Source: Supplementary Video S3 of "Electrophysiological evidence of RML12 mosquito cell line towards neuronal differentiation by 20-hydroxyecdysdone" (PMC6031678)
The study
The authors grow RML12, a continuous cell line from Aedes albopictus larvae, with the insect moulting hormone 20-hydroxyecdysone (20HE). They test whether treated cells take on neuron-like form and electrical activity, using microscopy and microelectrode arrays.

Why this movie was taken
It is one of three time-lapse videos of culture dynamics. Here RML12 cells are in serum-free L15 medium with 20HE (2 μg/ml); the companion videos show RML12 in regular medium with 10% serum, and Aedes aegypti primary neurons. The view is a single panel, a greyscale transmitted-light image with a round bright field on black; no fluorescent marker is described. Filming began 24 h after seeding. The methods give one picture per minute for about 3 days, but this file has 100 frames, so the real time between its frames is uncertain. No clock or scale bar is visible, and the scale of the video is not stated.

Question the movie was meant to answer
How do the cells behave over time in this medium, in shape, contacts with neighbours and movement, and how far do individual cells travel?

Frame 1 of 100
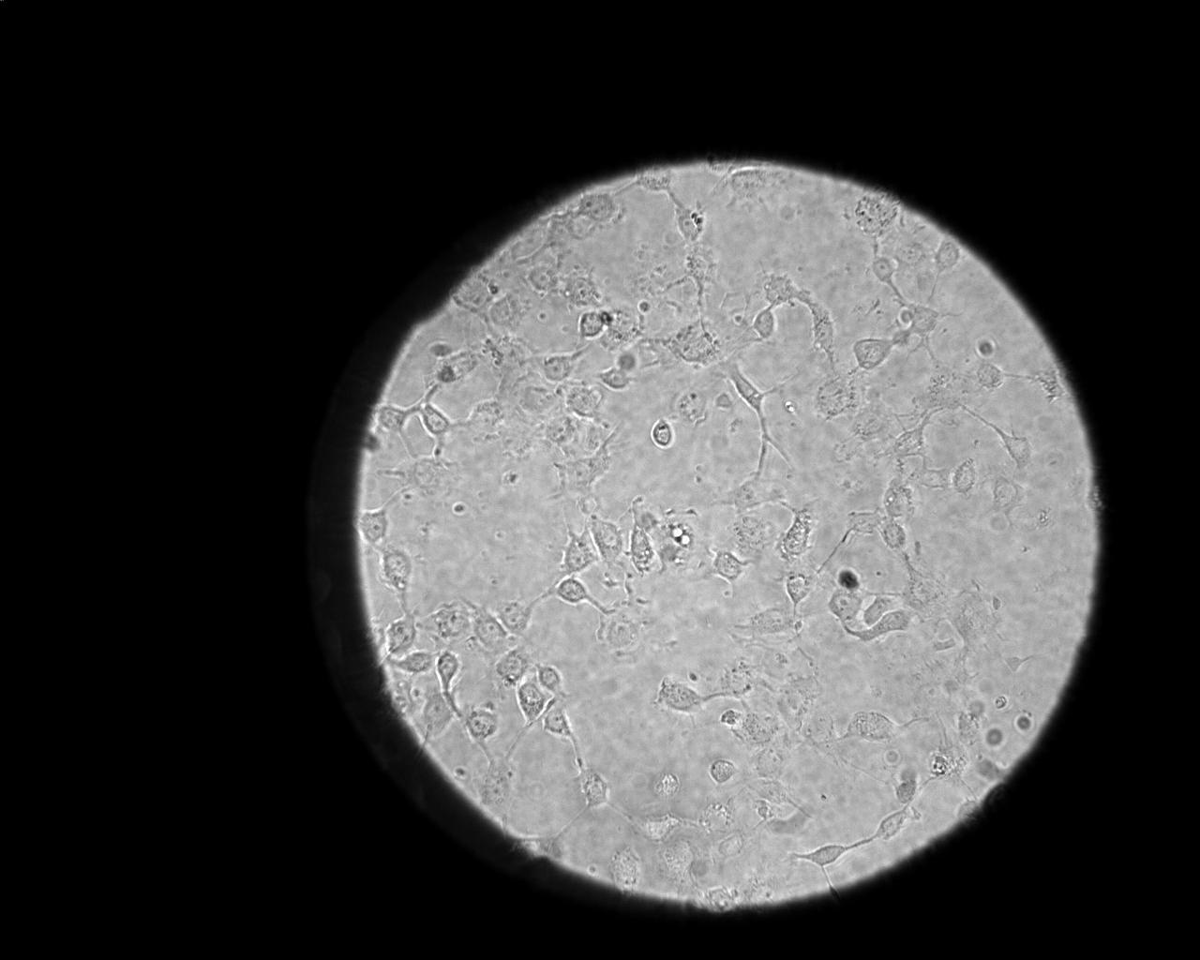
RML12 cells descend from *Aedes albopictus* larvae and divide indefinitely, and here they sit in serum-free medium with 20-hydroxyecdysone. In insects generally, this steroid enters the cell and binds the EcR/USP nuclear receptor, switching on gene cascades that drive moulting and remodel neurons; in some other insect cell lines it slows division and makes cells elongate and grow processes. The movie asks what such cells do next: whether they keep their extensions, hold on to neighbours or crawl away.

A day after seeding, the population is attached, sparse and already mixed in shape. Many cells have a compact body drawn into one, two or several tapering processes, presumably supported by microtubules and actin. Near the centre one slender cell sends out a long process that forks, and elsewhere processes reach adjacent cells, linking bodies into short chains and loose networks. Other cells lie flat and granular with ragged margins, while a few are round and refractile, either weakly attached, dividing or dying.

This form is neuron-like, but contrast from refraction cannot show axons, synapses or excitability; migrating cells also stretch this way. Serum withdrawal could contribute too, so the shapes alone cannot be credited to the hormone.

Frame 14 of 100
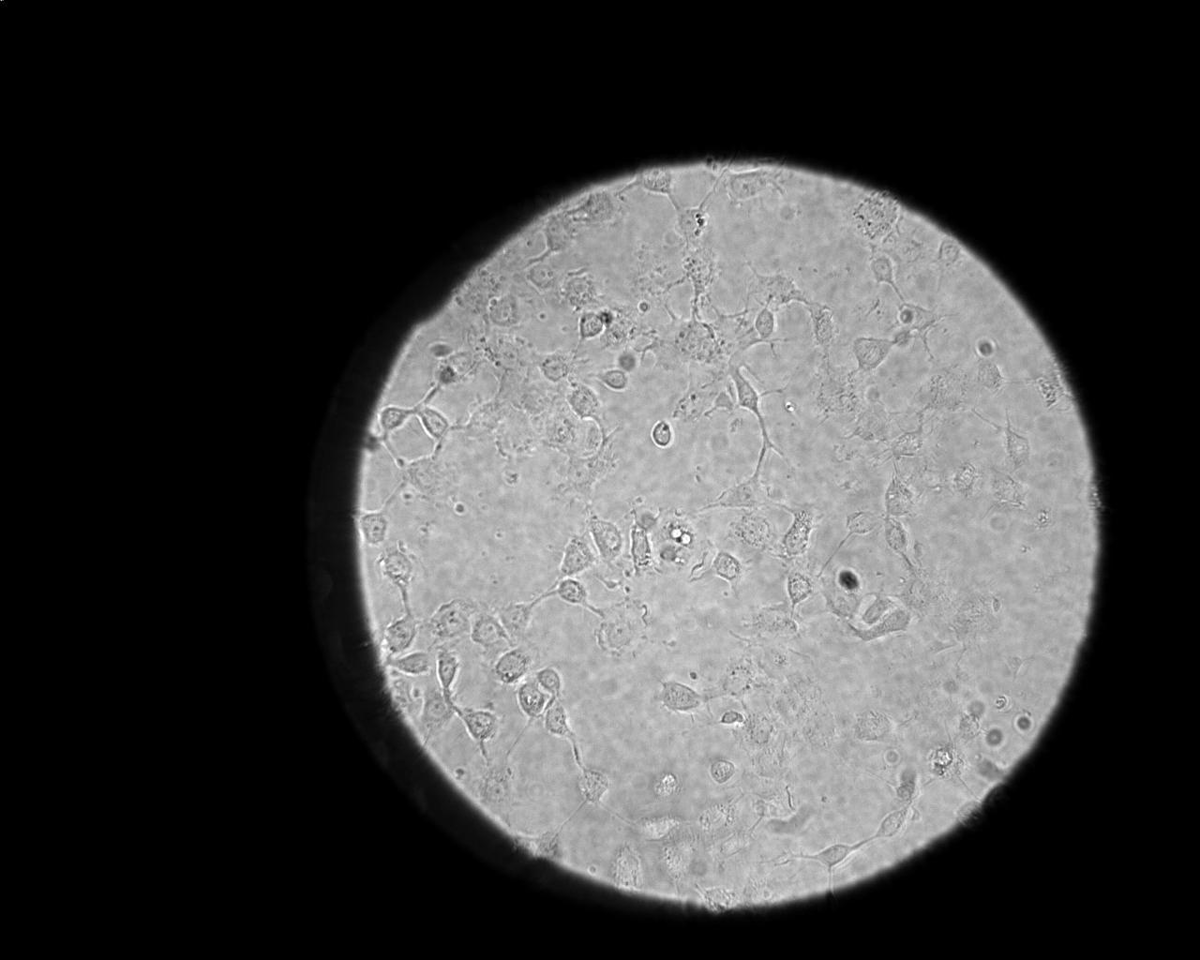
The cells are remodelling their processes while their bodies mostly stay put: nearly all can be matched to their starting sites, displaced by less than a body width. This looks like anchored cells probing and holding neighbours more than crawling, presumably with actin driving the tips and microtubules stabilising the longer shafts.

The central slender cell keeps its long process, and one branch now runs more distinctly into the flat cell below, which has drawn into an angular, tapered form with its own sideways extension. A small cell beside the slender one's body has become pointed, and a flat cell nearer the dense group has grown a tail. Change also runs the other way: in the arched pair above, one elongated cell has shortened, leaving a thinner link, and a cell near the far edge has lost most of its long process.

The round refractile cell near the centre neither spreads nor divides, so it is probably quiescent or dying. Touching processes may adhere, but nothing here shows signalling.

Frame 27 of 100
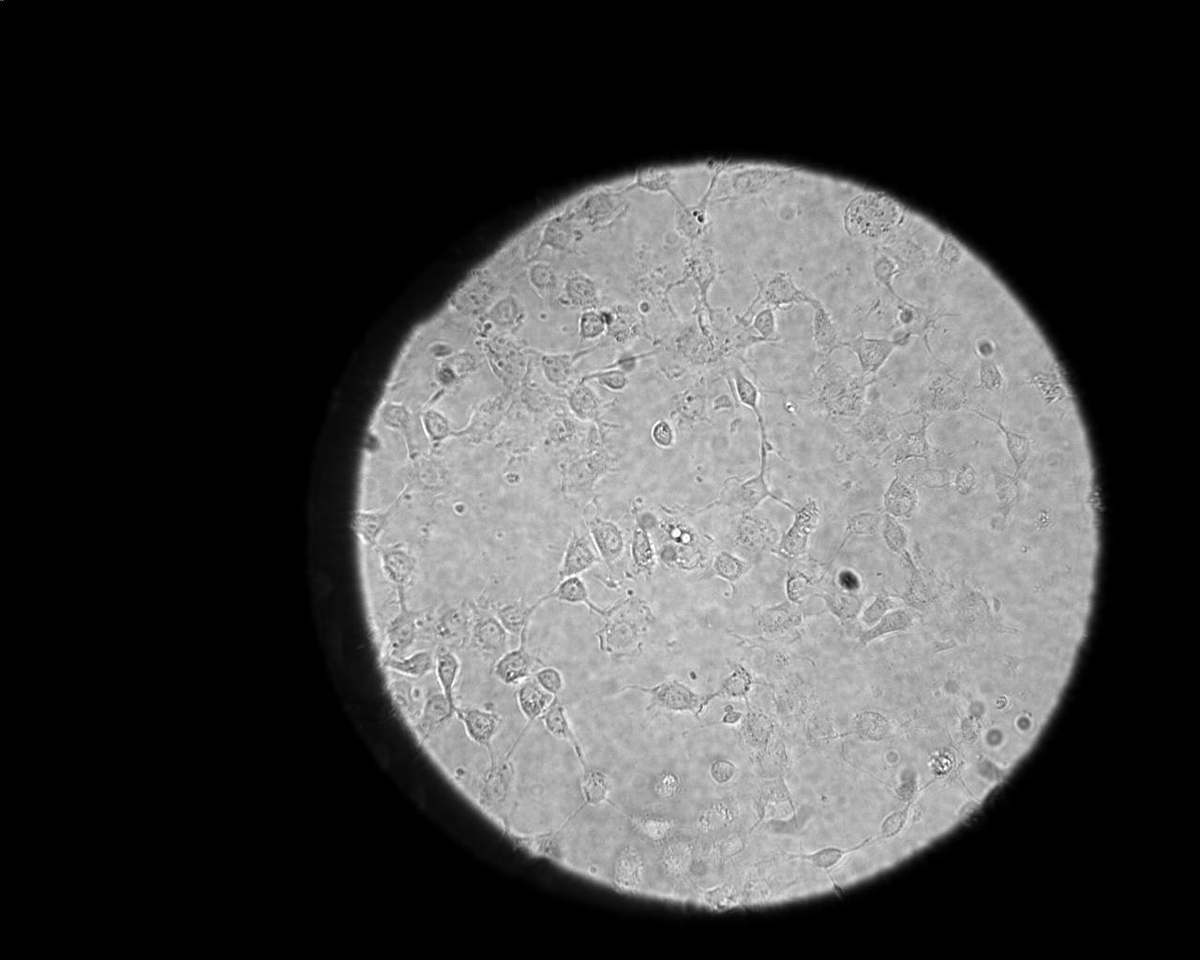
The cells keep rewiring their contacts while their bodies stay largely anchored, so remodelling still outweighs travel. The central slender cell's long process has straightened and thinned and has lost most of its side twigs, as if pulled taut. The cell it reaches has contracted into an angular shape, and the faint arc that already joined it to the granular cell beside it has shortened and sharpened into a straight link, so this chain is tightening more than growing. Adhesion at the tips with actomyosin tension along the shafts would explain this, though force is not measured.

Below, a spindle-shaped cell gains a second process late in the interval, opposite the one that already holds a neighbour, while that neighbour draws in from a flat form to a compact one. Links also fail: the paired cells at the left edge separate late in the interval, one becoming flat and faint. Near the upper right edge, a ragged granular cell smooths into a broad disc, perhaps retracting its margin.

Gain and loss together suggest reversible shape change, with no clear progression toward a neuronal state.

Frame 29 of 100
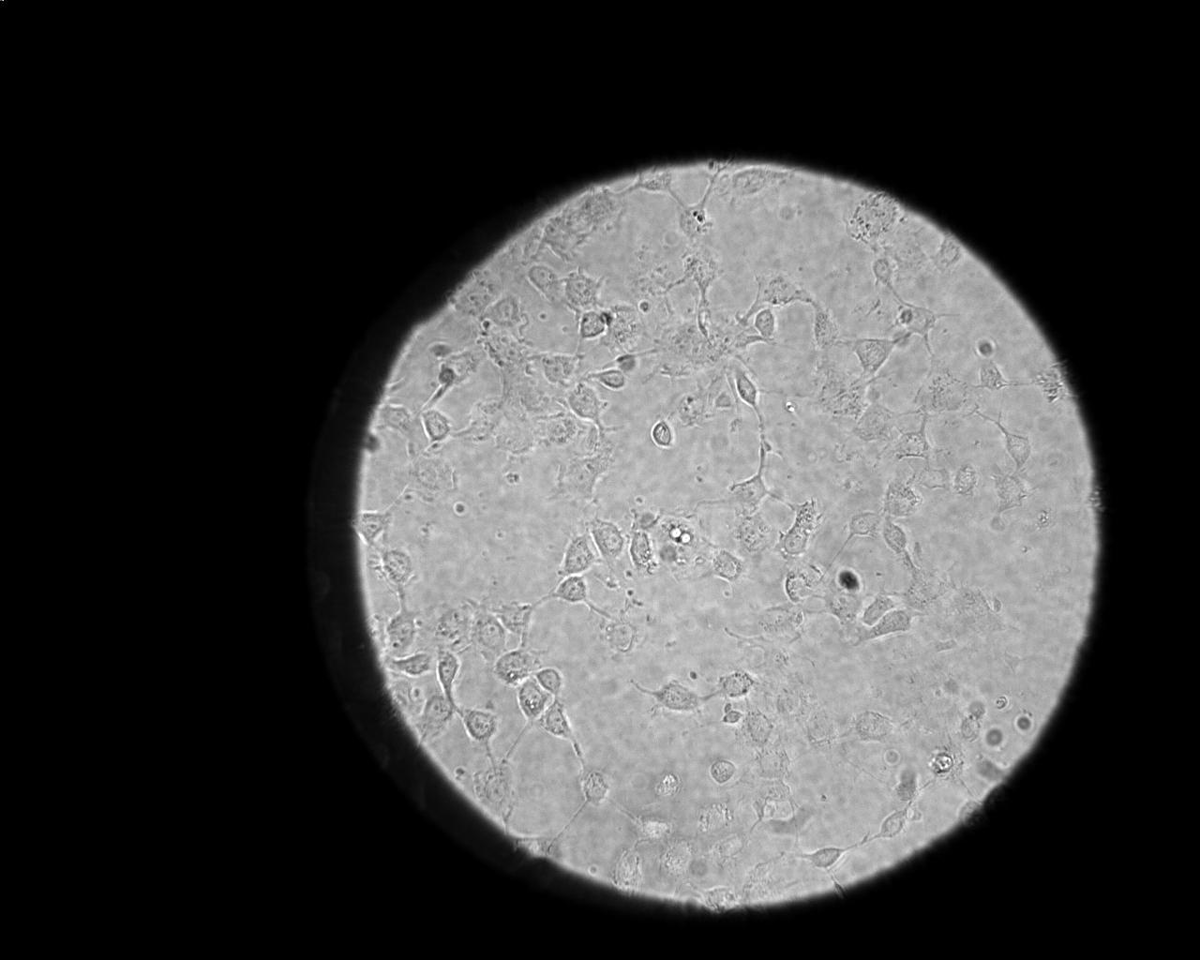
The flat cells are cycling between spread and contracted states much faster than the network around them changes. Below the central cluster, the broad granular cell pulls in over just two frames: its wide sheet first shrinks to a ragged, ruffled rim, with a wavy strand left beside it, then becomes a small, faint body as the strand disappears. It stays at the end of its neighbour's process, so that contact appears to survive the collapse. Loss of peripheral adhesions followed by actomyosin contraction would explain this, though damage to the cell cannot be excluded.

The disc near the upper right edge has become ragged and smaller again, so its earlier smoothing was more likely spreading than margin retraction. Meanwhile, a faint flat cell near the left edge rounds out into a broader disc, and toward the right edge a small cell now reaches its granular neighbour through a thin process.

Most bodies and long links hold their positions, so individual cells barely travel here.

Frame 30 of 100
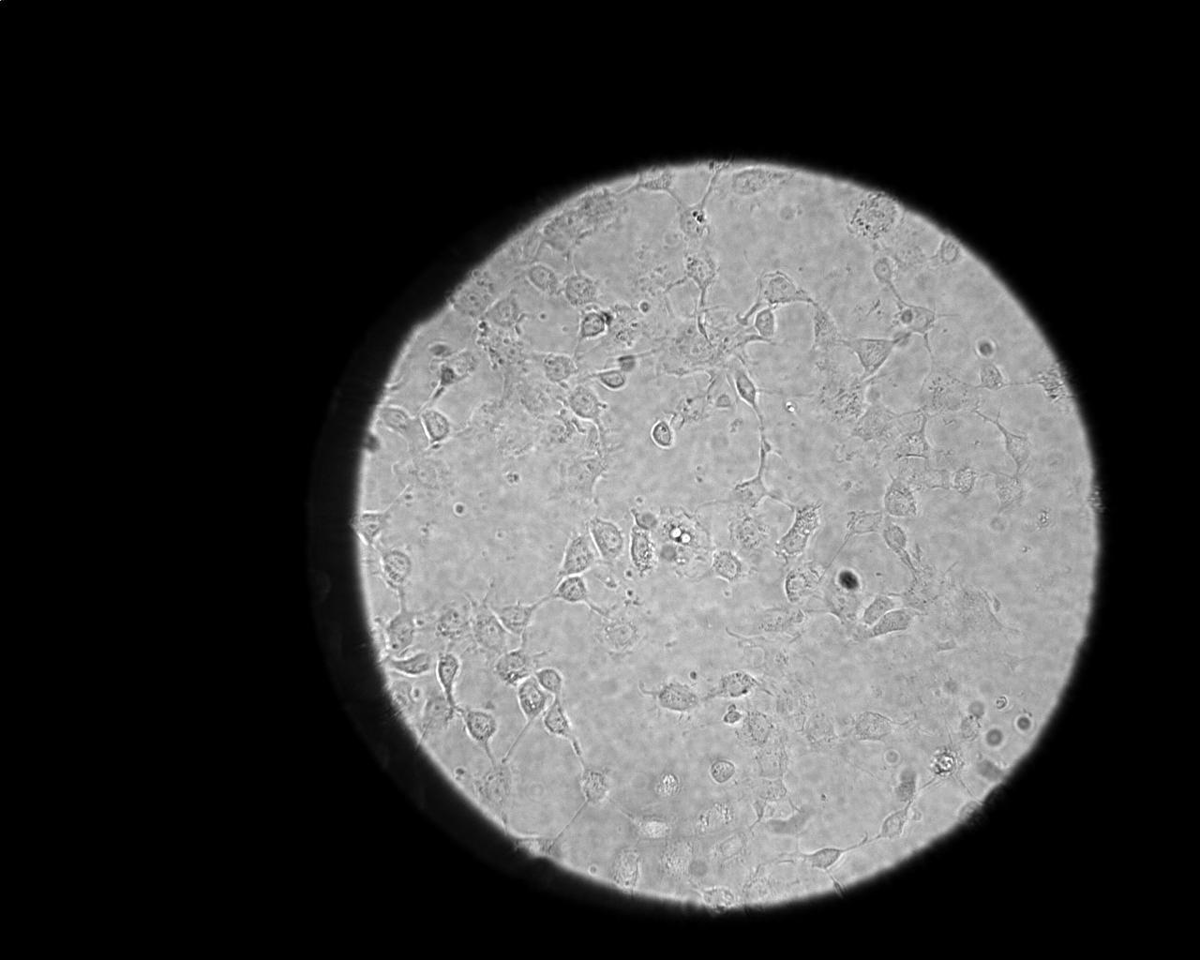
The flat cells keep switching between spread and contracted states in both directions, while the network holding them barely moves. Below the central cluster, the granular cell that had collapsed now has a broader, ruffled margin again, still beside its neighbour's process. That recovery makes lethal damage less likely and favours reversible loss and regrowth of the actin-rich edge. To the right of the touching pair, a faint cell that was already spread keeps its wide, thin sheet, whose drawn-out corner now has a sharper edge. Conversely, the disc near the left edge shrinks and fades.

Processes behave more independently. An oval cell above the dark round body flattens into a ragged, angular form yet keeps its long, straight process, so its shaft and attachment outlast reshaping of the body. Lower down, the spindle cell's outward process has mostly withdrawn, while its contact with the neighbour persists and that neighbour extends a fine process on its far side.

The central slender cell's long link remains, and bodies scarcely travel.

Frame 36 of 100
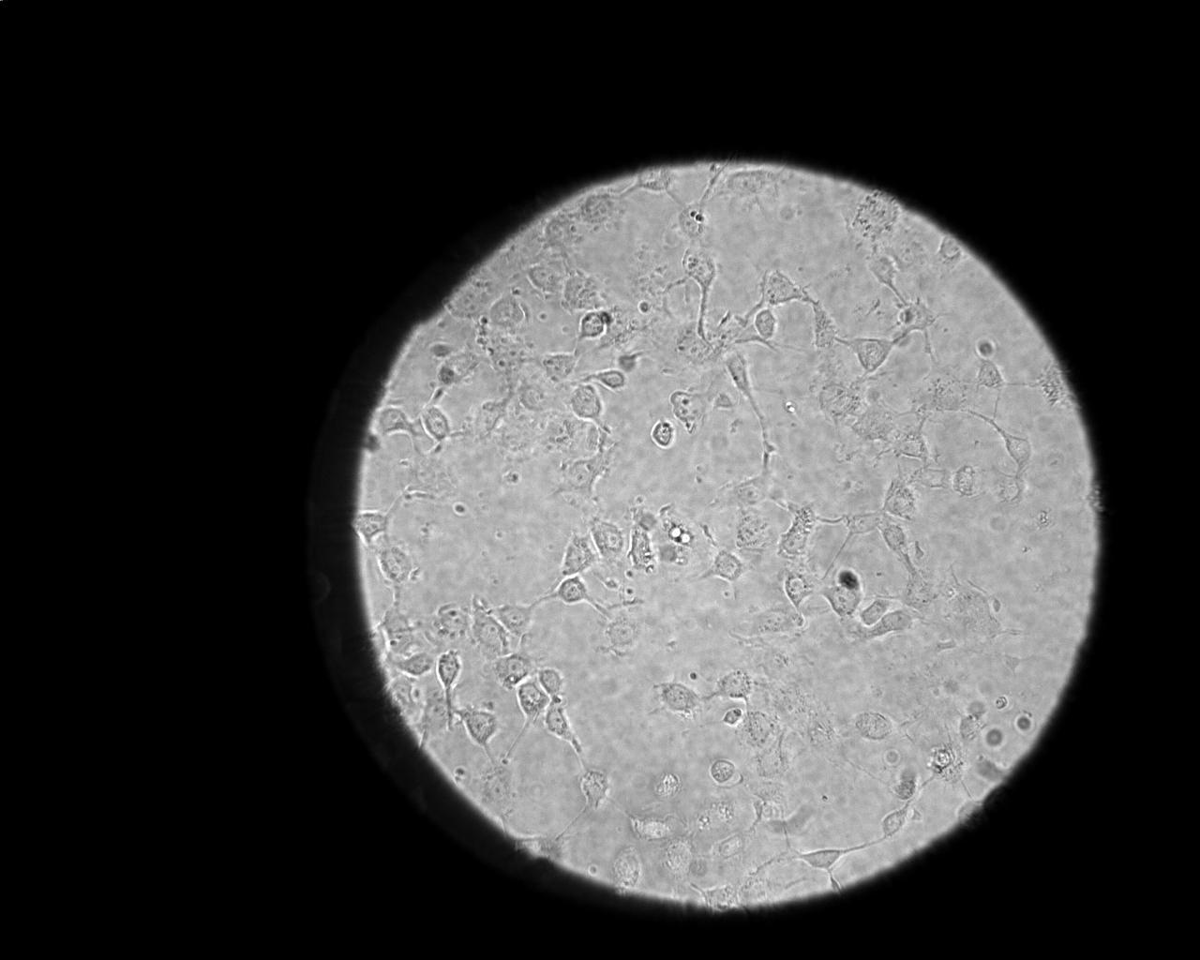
The cells are extending new bridges while some flat neighbours contract, so the network gains links with little crawling. Above the dark round body, the granular elongated cell and the small angular cell beside it become joined by a thin process late in the interval. Toward the right edge, another cell sends a process down to its neighbour's long arm. Actin-driven growth followed by adhesion would fit, though touching processes need not be synapses.

The central slender cell's body lengthens and shifts slightly away from its partner while keeping its long shaft. That partner loses its angular outline and its clear link to the granular cell, so the chain formed earlier is weakening there.

Near the centre, the cell with bright inclusions draws in its broad sheet, leaving thin fragments beside it, and the ragged cell next to the round refractile cell becomes compact and sharply outlined. These are probably further adhesion-and-contraction cycles, although stress cannot be excluded.

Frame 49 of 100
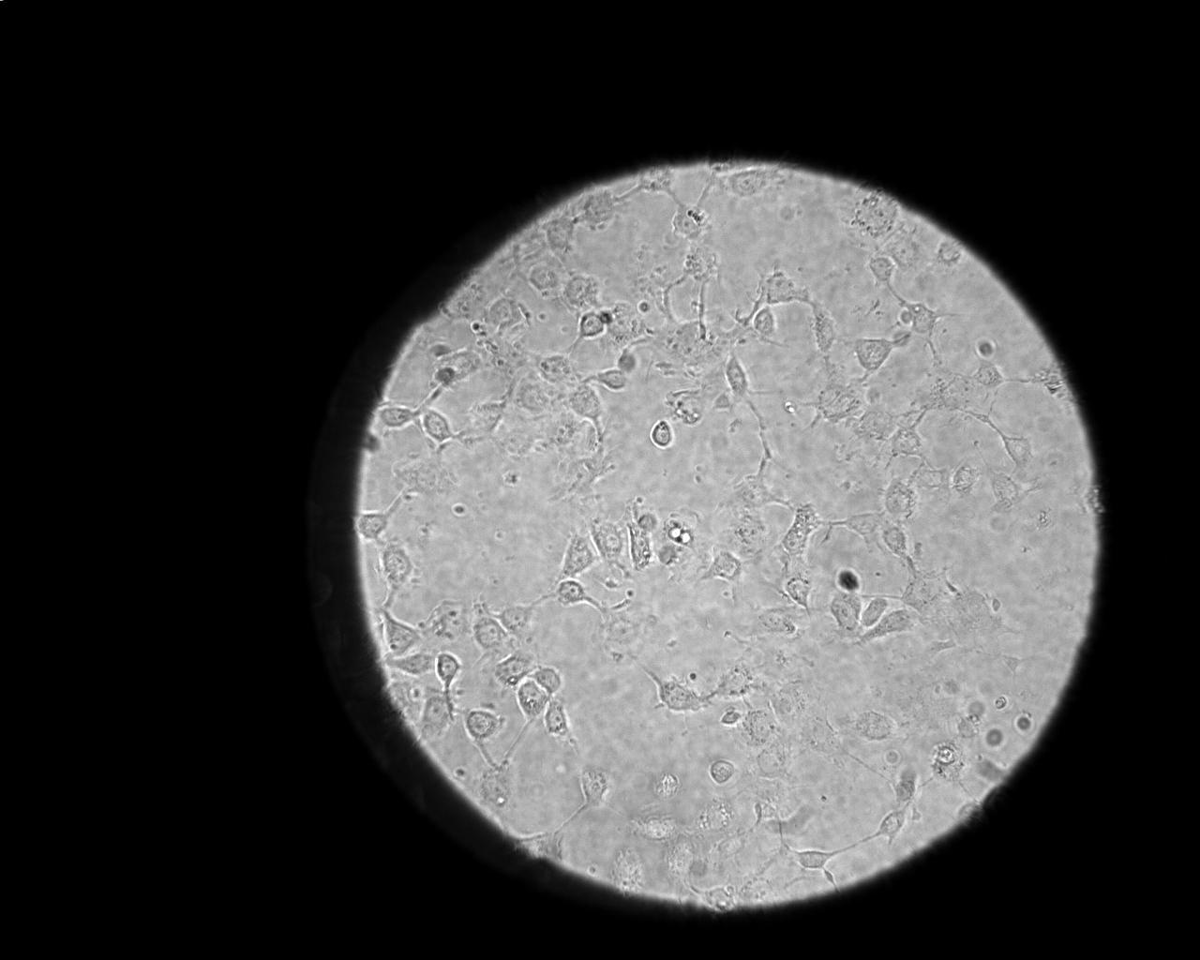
The cells are redistributing their processes, and individual links prove as replaceable as the flat margins, while most bodies stay within about a body width of their earlier sites. In the lower centre, the cell tethered to a granular neighbour regrows a tapered process from its opposite side early in the interval, at a steeper angle than the one it lost before. This arm thickens, reaches the edge of the flat cell it points at, and is kept, making the cell bipolar again. Local actin protrusion stabilised by microtubules would explain this, though repeated growth and loss argue against a fixed neuronal axis.

The central slender cell's body shortens into a compact spindle and begins to slip back toward its partner while its long shaft persists. The partner spreads again and probably reaches back toward the granular cell, so the weakening noted earlier was not permanent. Near the left edge, two cells rejoin through tapering extensions.

Above the dark round body, the long straight process comes loose at its far end and is drawn up into a short, dark remnant, showing that even durable shafts can be lost. The newer bridge nearby breaks for a few frames early on, is remade and then holds. The cell beside the round refractile one becomes ragged again, supporting reversible contraction.

